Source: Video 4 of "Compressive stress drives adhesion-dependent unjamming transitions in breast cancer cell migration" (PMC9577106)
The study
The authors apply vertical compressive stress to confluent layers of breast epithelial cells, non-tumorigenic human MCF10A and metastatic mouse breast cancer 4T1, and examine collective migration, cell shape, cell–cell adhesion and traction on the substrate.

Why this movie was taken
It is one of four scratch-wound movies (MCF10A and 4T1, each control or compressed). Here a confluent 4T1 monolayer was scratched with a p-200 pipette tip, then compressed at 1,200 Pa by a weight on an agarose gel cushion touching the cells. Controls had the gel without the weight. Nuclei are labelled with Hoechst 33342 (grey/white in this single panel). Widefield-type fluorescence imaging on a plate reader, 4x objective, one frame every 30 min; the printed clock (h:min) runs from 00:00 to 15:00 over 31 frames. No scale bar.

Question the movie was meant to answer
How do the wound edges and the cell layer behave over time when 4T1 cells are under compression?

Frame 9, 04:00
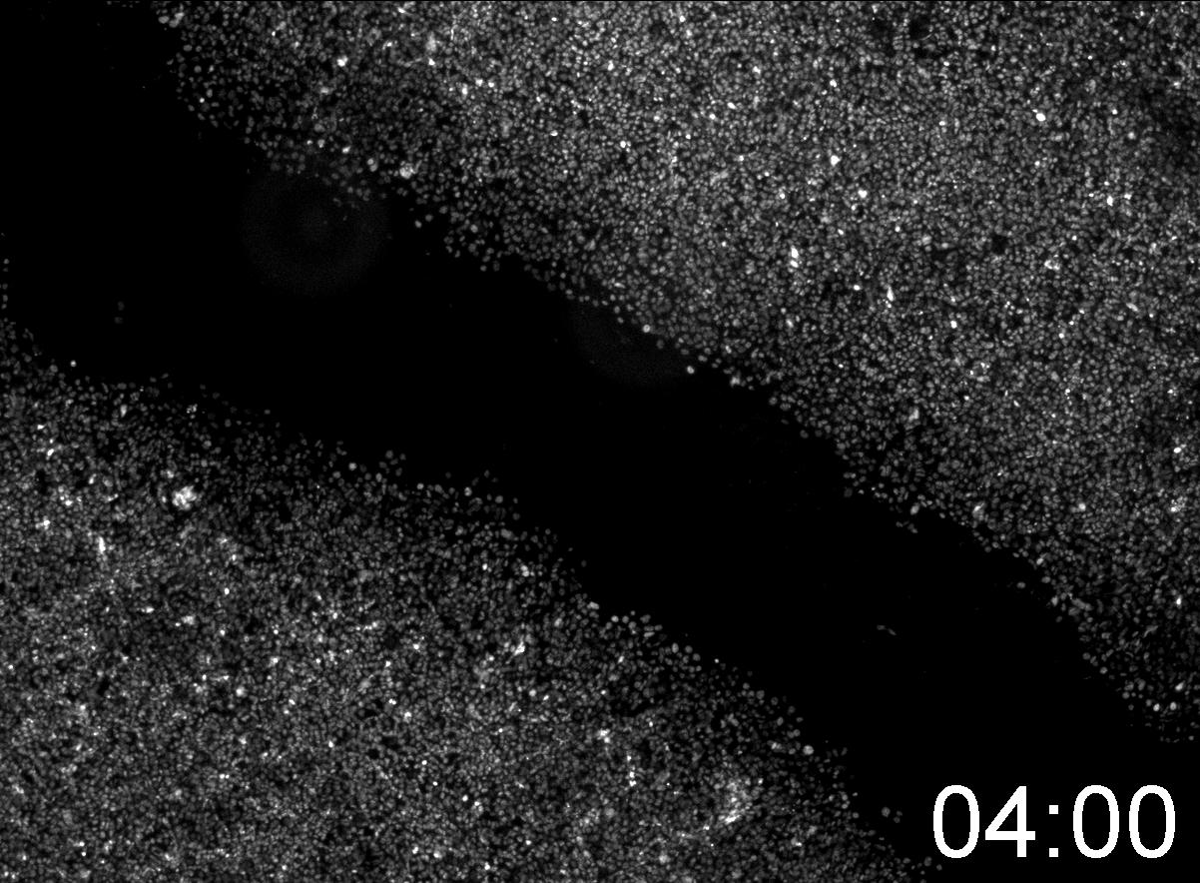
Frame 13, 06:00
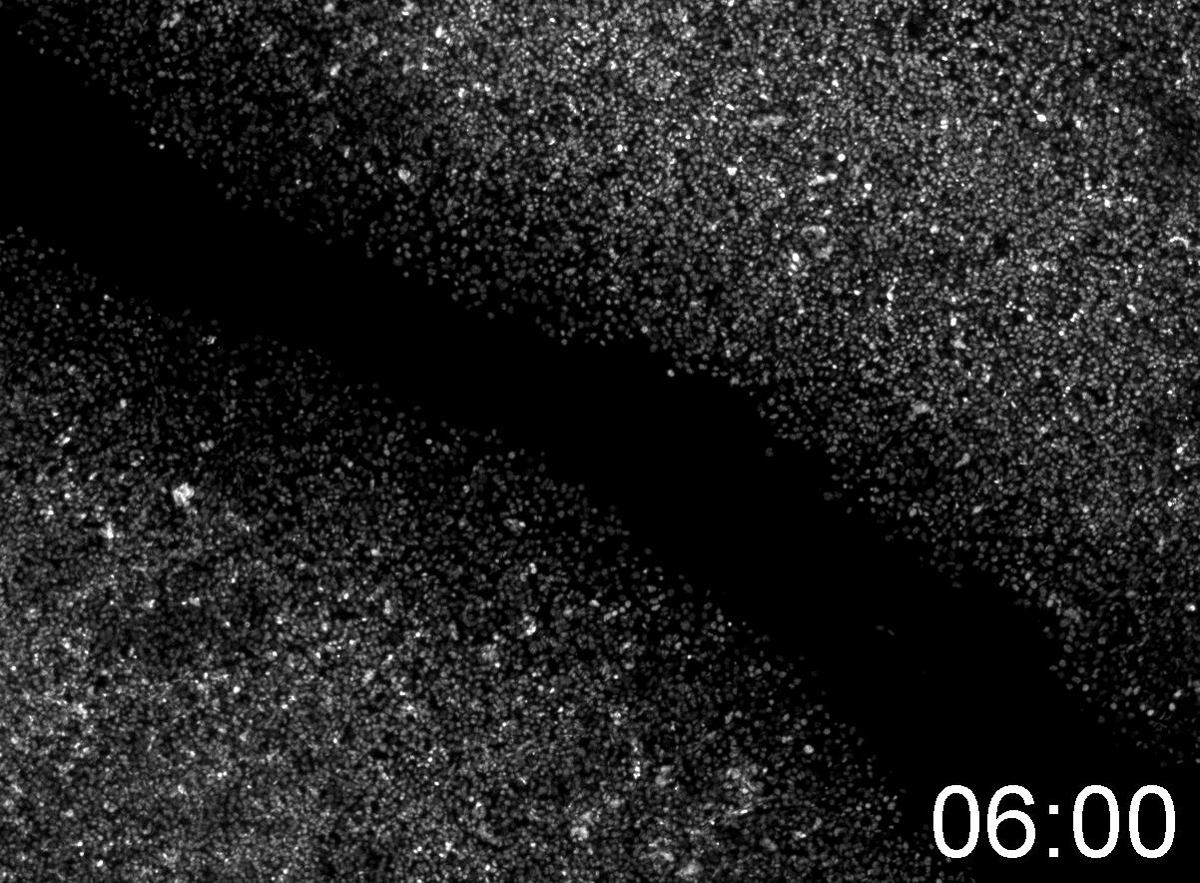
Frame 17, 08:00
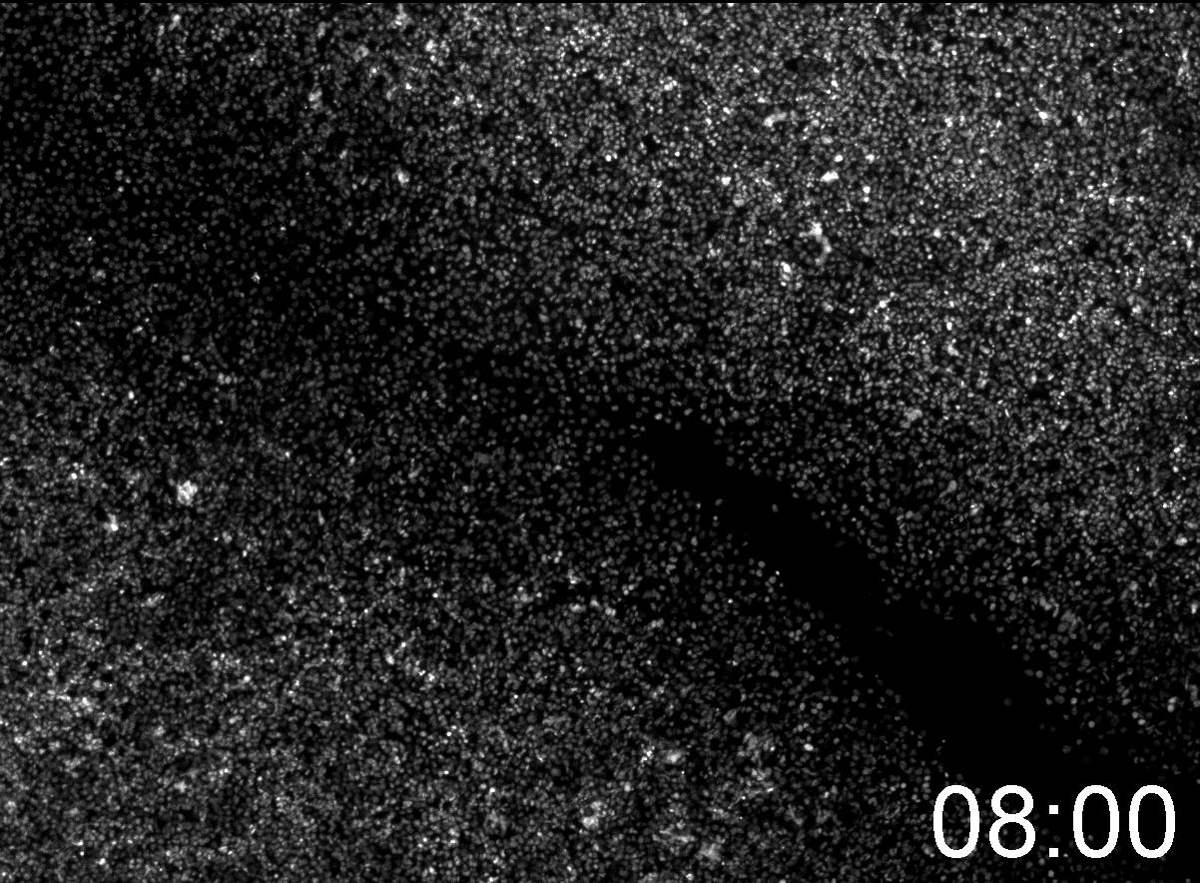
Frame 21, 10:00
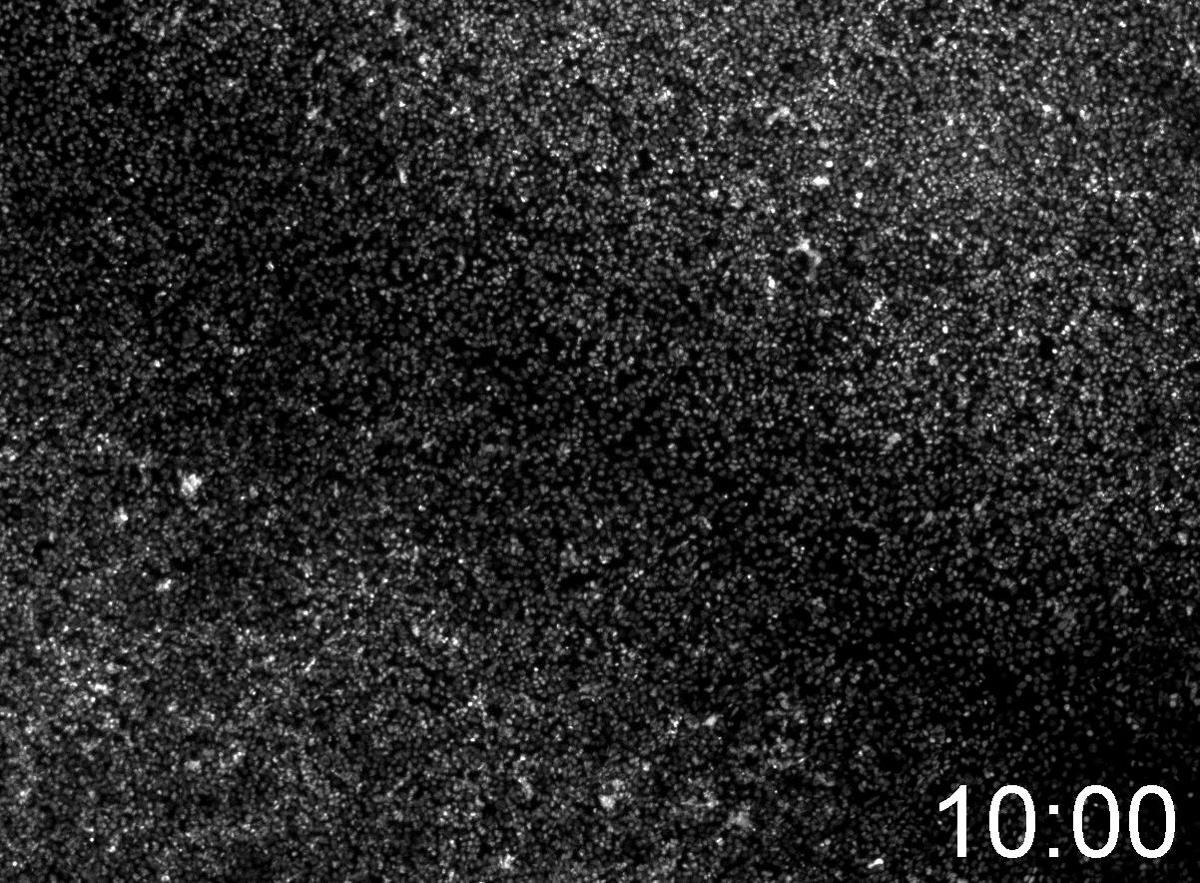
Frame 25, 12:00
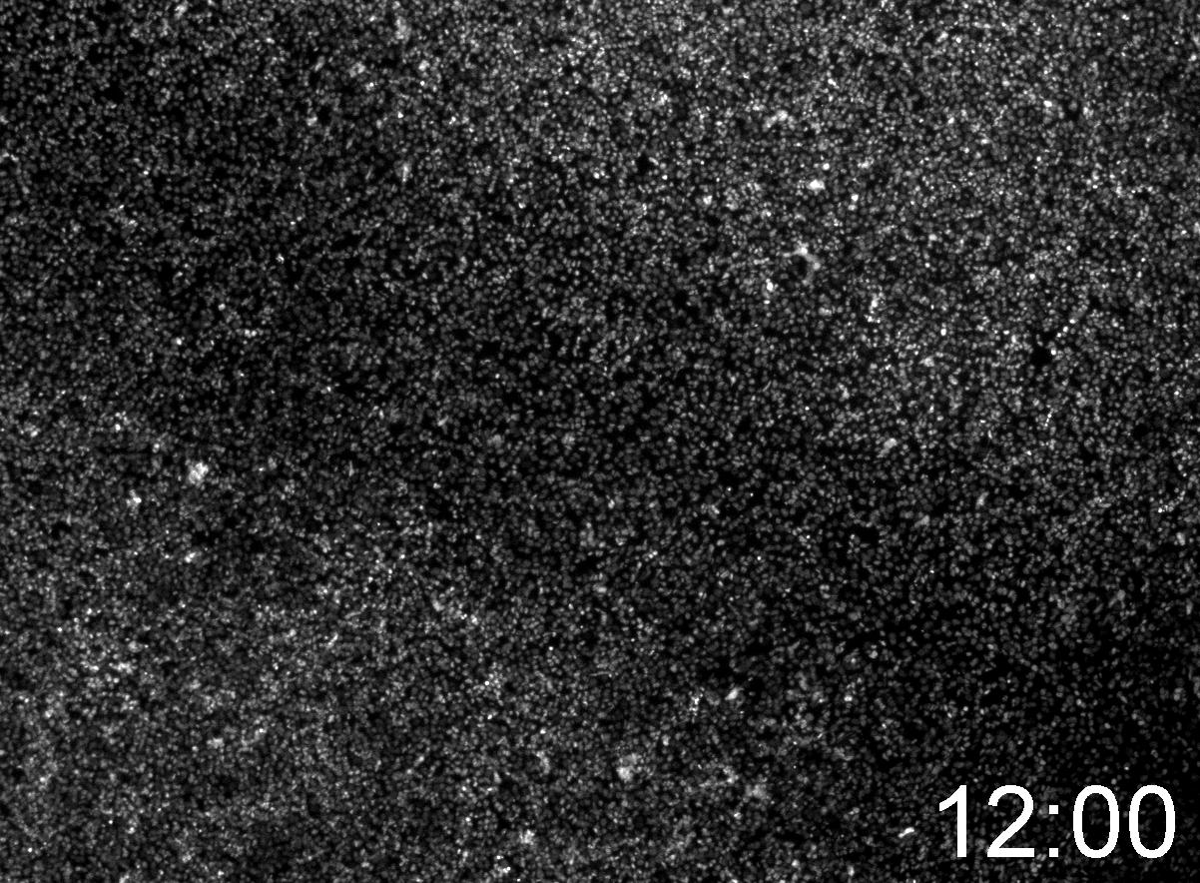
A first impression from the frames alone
A braking step starts at the join on contact, while deeper cells keep flowing. Seen: the bright nucleus near the lower front moves at a steady, high speed up to 07:30, slows clearly by 08:00 and moves only about a quarter as fast by 08:30. It does not slow noticeably before contact. The doublet farther back also slows, but afterwards keeps moving faster than the near-front nucleus, and the deepest bulk flow peaks only around 09:00. Inference: stopping may spread backward from the contact line, mirroring the earlier backward spread of recruitment. That would make the layer compact from the join outward, like a traffic jam. Contact inhibition explains the stop at the join but not by itself a backward-moving brake.

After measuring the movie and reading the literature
Closed wound slows first near the join
In one movie of a squeezed cancer-cell layer, cells nearest the place where the two wound edges met slowed first and cells farther back slowed later in 23 of 24 stretches tested, but deep in the lower layer that late slow-down did not follow when the local stretch of wound had closed.

When a scratch in a squeezed 4T1 layer closes, does the stop at the join travel back into the sheet? There is one such wound, and the tests that could name a cause (a second closing well, force maps, weakened junctions) cannot be run from this movie.

The first reader's near-front nucleus is real and part of the layer: 19-24 px per frame until 07:30, then 12, then 5. The deep flow peaks near 09:00-10:00. But the doublet behind slowed before the near-front nucleus, while the gap there was still open. That pair cannot show a backward brake.

I then tracked patches of nuclei on both sides. In 23 of 24 stretches along the wound, slowing comes later with distance from the join. A synthetic movie with a simultaneous brake shows no such delay.

Is contact the trigger? The wound closes like a zip from left to right, so braking should follow local closure. At 120-240 px it does, on both sides (10 and 13 stretches, p 0.0003 and 0.016). Close to the join the median time matches closure, but the stretch-level test is not significant, and 45 of 122 near tracks slowed before their own stretch had closed. Beyond 240 px in the upper sheet, recruitment timing accounts for most of the match. Beyond 240 px in the lower sheet there is none (rho -0.65), and 422 of 543 tracks were still speeding up across local contact.

So the order with distance is seen; one brake wave through the whole layer is not. Late recruitment must contribute. There is also no evidence for a jam: the thinned strip refills to about bulk density, not above, though counting saturates. The best account is a stop near contact plus inflow that relaxes as the strip fills. What drives the inflow is untested.

Control MCF10A slows near its join on contact, most clearly in one of four stretches, but has too little deep flow to test spreading; the other two movies never close and show no braking step.

The source paper's wound figures and supplements stop at closure, average over 16 h, or measure traction at 3 h; I found nothing on the post-contact phase. Tissue-collision work already reports velocity changes that begin at the contact line and move inward, and flow down density gradients. What remains is a modest new case: distance-ordered slowing in one compressed tumour-cell wound, with deep lower cells that accelerate past local closure.

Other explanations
1. A distinct backward-travelling brake through the sheet (first reader). For: order with distance in 23 of 24 stretches; closure-following at 120-240 px. Against: deep lower sheet rho -0.65; pre-contact slowing of many near tracks; doublet order. A travelling front and diffusive relaxation cannot be told apart at 30 min. About 25%.
2. Late tail of recruitment. For: rise time is also later with depth in 9 of 11 lower stretches; deep lower cells are still accelerating after contact (422 of 543 tracks); it absorbs most of the upper deep correlation. Against: in the upper sheet rise time has no steady order with distance (8 of 13 positive) although braking does (12 of 13). Contributor about 70%; sole cause about 20%.
3. One global slow-down by clock. For: deep lower rows decline together after about frame 20. Against: braking at 120-240 px sweeps with closure on both sides. About 20% for the deep lower rows only.
4. Traffic jam compacting outward from the join. For: a strip beside the join narrows from 82 to 41 px (left third). Against: density reaches bulk level, not above, and is slightly lower than deep with a finer detector (144 vs 150), though counting saturates. About 10%.
5. Slowing before contact by thinning or exhaustion of the fast front. For: 45 of 122 near tracks (both sides) crossed t60 before local closure. Against: closure time is only good to about a frame. About 25% as a contributor.
6. Tracking, drift or debris artefact: synthetic null flat, two sheets oppose each other. Under 5%.

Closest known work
Nearest, opened by keyword passages: PMC9276766 (Nat Commun 2022), velocity and density kymographs of colliding monolayers. Identical tissues reverse soon after collision; MCF10A meeting MCF7 reverse within 8 h 'starting at the boundary and progressively moving into the MCF10A monolayer'; boundary drift follows density gradients. Same: a velocity change begins at the contact line and moves inward; flow down density gradients. Different: freely expanding tissues, reversal rather than slowing, no compression.
Opened by keyword passages: PMC4109844 (PLoS Comput Biol 2014), backward waves of acceleration in wound assays including a tumour line; coordination is shown through the post-closure phase, other analyses stop at first contact because contact perturbs local properties.
Search-result openings only, not opened: PMC5990758, PMC7757824.
What is left as new: in one compressed 4T1 wound, slowing that is ordered with distance from the join after contact, and deep lower cells that keep accelerating past local closure. No identical result was found in nine... searches were limited (7), so absence in print is not established.

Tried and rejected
My first draft said braking within 60 px follows local closure on both sides. The stretch-level test does not support that for <120 px, so it is withdrawn; only the median timing (about 0 frames from closure) remains, with wide scatter. I also withdraw a brake speed and all micrometre conversions.
Ordinary PIV loses lock between fast front and slow interior in frames 12-17; tracks were seeded after closure and run backward. Tracks surviving to frame 13 may be biased toward well-tracked areas, and near-join tracks are few. Global phase-shift registration was too crude for drift. Backward tracks of the doublet and another blob before frame 13 score low and were not used. Nuclear counts saturate. Movie 1 gap widths by threshold were spoiled by debris; closure was read by eye.

